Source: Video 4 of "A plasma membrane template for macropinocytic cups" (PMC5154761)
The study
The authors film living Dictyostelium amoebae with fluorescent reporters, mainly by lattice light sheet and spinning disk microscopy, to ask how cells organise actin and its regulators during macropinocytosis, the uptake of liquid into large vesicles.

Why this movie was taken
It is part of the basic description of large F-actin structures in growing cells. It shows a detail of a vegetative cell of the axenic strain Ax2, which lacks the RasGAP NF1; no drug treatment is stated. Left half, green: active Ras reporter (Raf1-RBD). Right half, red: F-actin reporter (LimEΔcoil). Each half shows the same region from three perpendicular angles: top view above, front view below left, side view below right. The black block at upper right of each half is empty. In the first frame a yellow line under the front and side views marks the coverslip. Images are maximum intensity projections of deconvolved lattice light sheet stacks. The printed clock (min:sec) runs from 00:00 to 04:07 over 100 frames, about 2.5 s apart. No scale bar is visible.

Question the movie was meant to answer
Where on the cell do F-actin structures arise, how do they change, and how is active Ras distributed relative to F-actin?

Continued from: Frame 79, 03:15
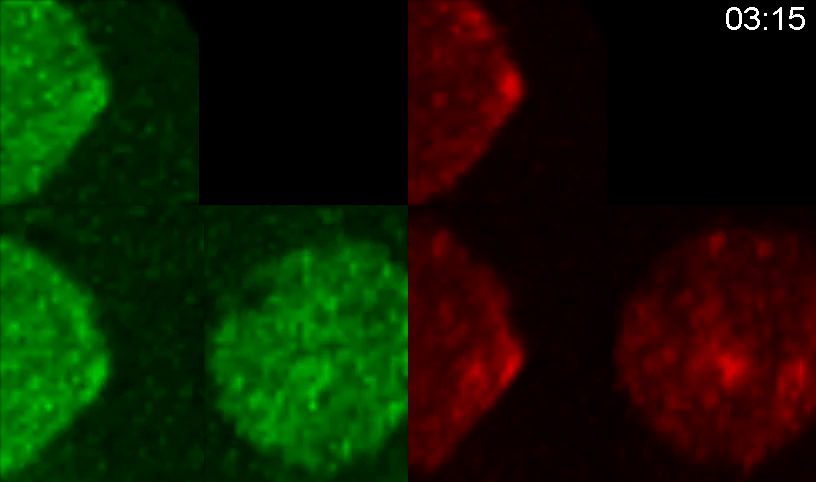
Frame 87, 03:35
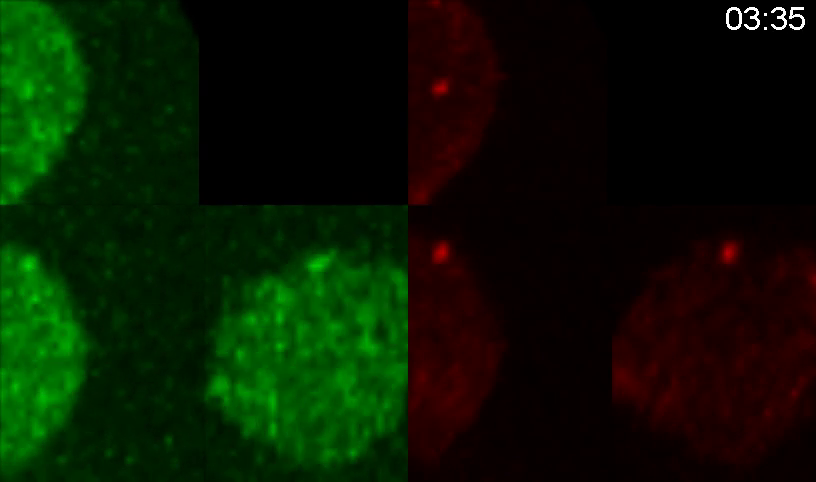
The cell has finished absorbing the failed cup's remains, and its actin has returned to small, scattered bursts. At the old tip, LimEΔcoil breaks into patches by 03:22 and is largely gone by 03:25, while the point flattens and the flank draws back into a smooth dome. With no polymerisation left to hold the tip out, cortical tension has probably rounded the surface; movement of the whole cell may add to the withdrawal.

The streaky lateral patch is gone by 03:22, so it was transient. Brief foci appear high on the cell at 03:17 and just above the old tip at 03:20. The second carries a small Raf1-RBD spot at 03:22, seen from both sides, and both have nearly gone by 03:25, so a little active Ras can accompany even a burst that makes no ruffle. From 03:25, F-actin gathers at the lateral edge where the view is cut off, without a clear Raf1-RBD match, and is fading by 03:35.

A new focus at the top of the cell, far from the coverslip, appears at 03:32 and sharpens by 03:35, when Raf1-RBD shows a small spot nearly alongside. This may be a nascent Ras patch, but a brief endocytic burst or spike remains as likely.

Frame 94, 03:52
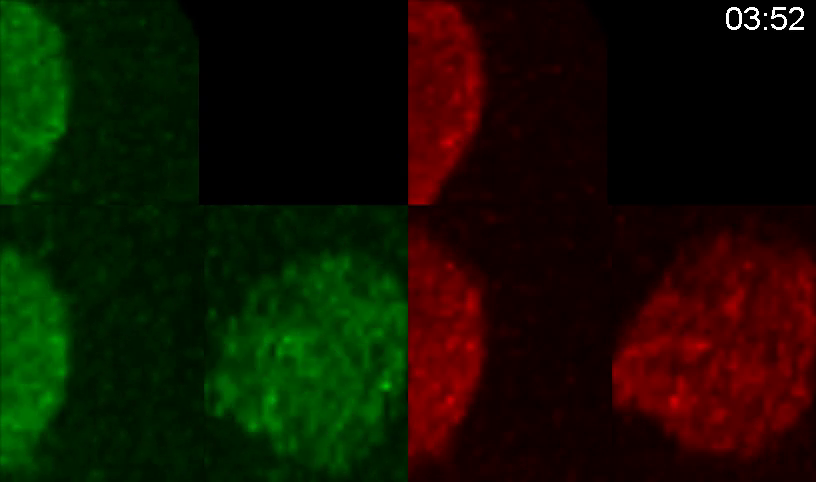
The cell stays in a quiet phase, firing brief cortical actin bursts without building another cup. The F-actin focus at the top of the cell holds at 03:37, weakens at 03:40 and is gone by 03:45. Raf1-RBD keeps only a weak spot beside it until 03:37. The possible nascent Ras patch of my last note therefore did not expand, making a short endocytic burst or spike more likely.

Two new foci appear on the lateral flank, both above the coverslip, the upper at 03:42 and the lower at 03:45. The upper has almost gone by 03:47. The lower is bright until 03:50, and Raf1-RBD forms a matching spot there at 03:47, two or three seconds after the actin. A weaker spot remains at the site to 03:52 as the actin fades. This may be a flicker of active Ras too small or brief to recruit a wider actin front, and here detectable Ras follows actin rather than leading it.

By 03:52 no focus dominates, and the brighter F-actin across the cell is probably rescaling. The smooth flank keeps drawing back gradually, through cortical rounding or movement of the whole cell.

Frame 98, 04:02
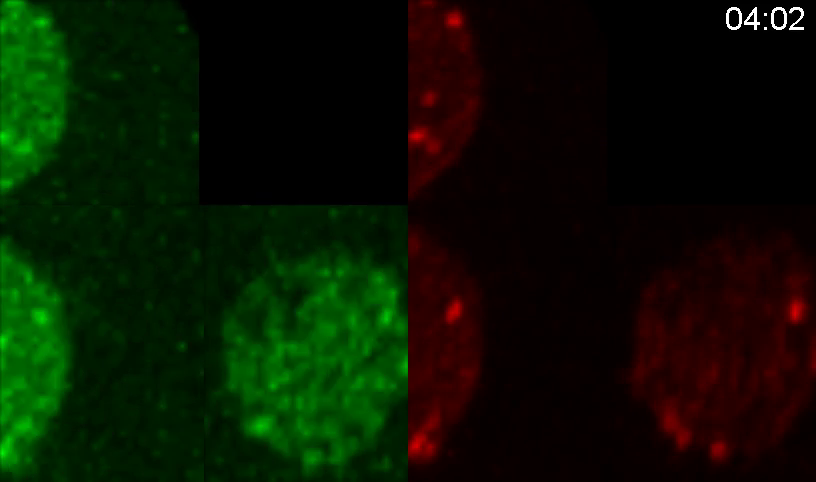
The cell is pulling in the lateral extension that had reached the cut edge of the view, while firing more small actin bursts. Seen side-on, the pointed edge withdraws mostly after 03:57 and is rounded by 04:02, while the free flank barely moves. This favours local retraction, probably by cortical tension, over movement of the whole cell.

An F-actin focus high on the flank at 03:55, with a matching Raf1-RBD spot at the membrane, is almost gone by 03:57, when another appears lower down and fades. At 04:00 two stronger foci form. The one on the opposite side, well above the coverslip, persists to 04:02. The one beneath the withdrawing edge gives way to a small cluster near the coverslip.

Raf1-RBD also has modest spots matching both of these sites in both frames. Signal bleed-through is an unlikely explanation, because equally bright F-actin foci earlier showed little or none, so some small bursts probably do carry active Ras. None has widened into a ruffle, so these could be tiny Ras patches or endocytic actin, with adhesion also possible for the low cluster.

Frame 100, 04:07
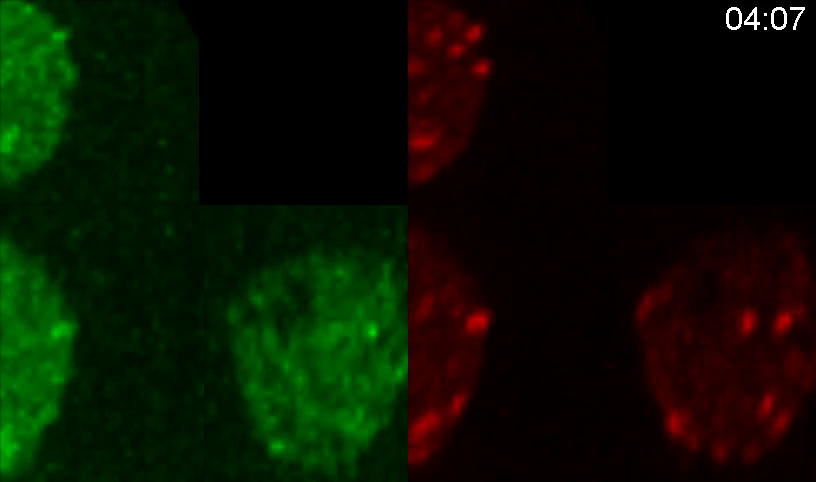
The cell is firing more cortical actin bursts, and one now pushes out a small spike, though no cup has formed by the end of the movie. A weak point appears midway up the free flank at 04:05. By 04:07 LimEΔcoil has condensed there into a bright focus, so local polymerisation is probably lifting the membrane. A second focus forms alongside.

Raf1-RBD has its sharpest spot at this neighbour, while at the spike itself it shows only a slight projection. Detectable active Ras therefore does not scale with F-actin or protrusion in these small structures, which could be spikes, endocytic bursts or very young patches.

Lower down, F-actin foci persist and multiply on both sides, while the cell narrows toward the coverslip. This fits adhesion-related actin or retracting cortex. The earlier Raf1-RBD match there is intermittent, weakening its support for active Ras.

High inside the cell, a rounded space excluding both reporters stands out at 04:05 and 04:07. It is probably a contractile vacuole or another vacuole in the part of the cell still in view, and nothing links it to the earlier cup, over a minute before. Only that cup carried a broad Ras domain with F-actin for much longer than 10 s.

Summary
This feeding *Dictyostelium* cell assembles actin either in brief cortical bursts or over broad patches that also carry active Ras. A first broad patch forms low on the flank near the coverslip at 00:15, with Raf1-RBD, and collapses within about 10 s. From 00:30, F-actin and Raf1-RBD rise together just beside it and a rounded protrusion advances. Assembly shifts upward, away from the coverslip, and by 01:02 walls surround a hollow. The front draws back a little after 01:12 while the tip flares into an open cup, a clear ring from 01:17, with F-actin strongest at the rim and active Ras brightest in the interior. Around 01:30 to 01:40 the cell body swings up behind it. The cup widens until about 02:07 but gains little depth. Active Ras then fades from its outer part (02:17), F-actin shrinks inward (02:37), and the stub retracts (02:45 to 02:57). No fluid-filled vesicle is seen behind the cup, so it probably failed. A compact Ras and actin burst at the same site (03:07) dies within about 10 s. The cell then rounds up and returns to scattered bursts through 04:07, probably because tension meets little sustained polymerisation.

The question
The movie answers partly. Both large F-actin structures arise low on the free flank, near the coverslip (00:15, 00:30); the second then builds its walls clear of it (00:40 to 01:02). It changes from crescent to ruffle, ring and broad cup, then shrinks and retracts (01:32 to 02:57). Active Ras occupies the same domain and expands with it, apparently lining the cup while F-actin concentrates at the rim (01:32, 01:47). Neither visibly leads at onset, but Ras fades first (02:17, 02:45). Small foci are mixed: several have a weak, brief Ras match (00:10, 00:57, 03:22, 03:47, 03:55), while equally bright ones have none. Projections cannot cleanly separate lining from rim, and one cropped cell with one cup cannot establish a rule.

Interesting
1. Detectable active Ras faded before F-actin in the cup. By 02:17 the Raf1-RBD-bright area had shrunk by about a third, the F-actin area by under a tenth; at the end (02:37 to 02:45) the lag was only a few seconds. The small burst looked similar (03:10 to 03:15). In other light-sheet work, failed cups most often lose their PIP3 domain first and F-actin afterwards (PMC7614961). Losing Ras may end filament renewal. I am fairly sure of the order, less of the cause. Test: measure membrane-to-cytoplasm ratios in many cups, and switch Ras off acutely with a recruitable GAP.

2. The cup kept widening while staying shallow, then stopped at about 02:07 and flattened. Cups usually close when their PIP3 domain stops expanding (PMC7614961), so here the stall led to collapse instead, perhaps because Ras faded before the rim could turn inward. Its failure is fairly likely, the cause speculative. Test: film many cups in fluorescent dextran and compare rim width, depth and Ras patch size with capture.

3. Two domains at nearly the same place had opposite fates: the first lasted about 10 s, the next, beginning some 5 s after it faded, grew into the cup. Another Ras and actin burst fired where the cup had been (03:07) but never spread. Some sites may stay primed, with chance or remaining Ras activity deciding whether a patch expands. Confidence is low, from few events. Test: map restart positions against chance, adding a PIP3 reporter, and a clathrin marker to exclude endocytic bursts.

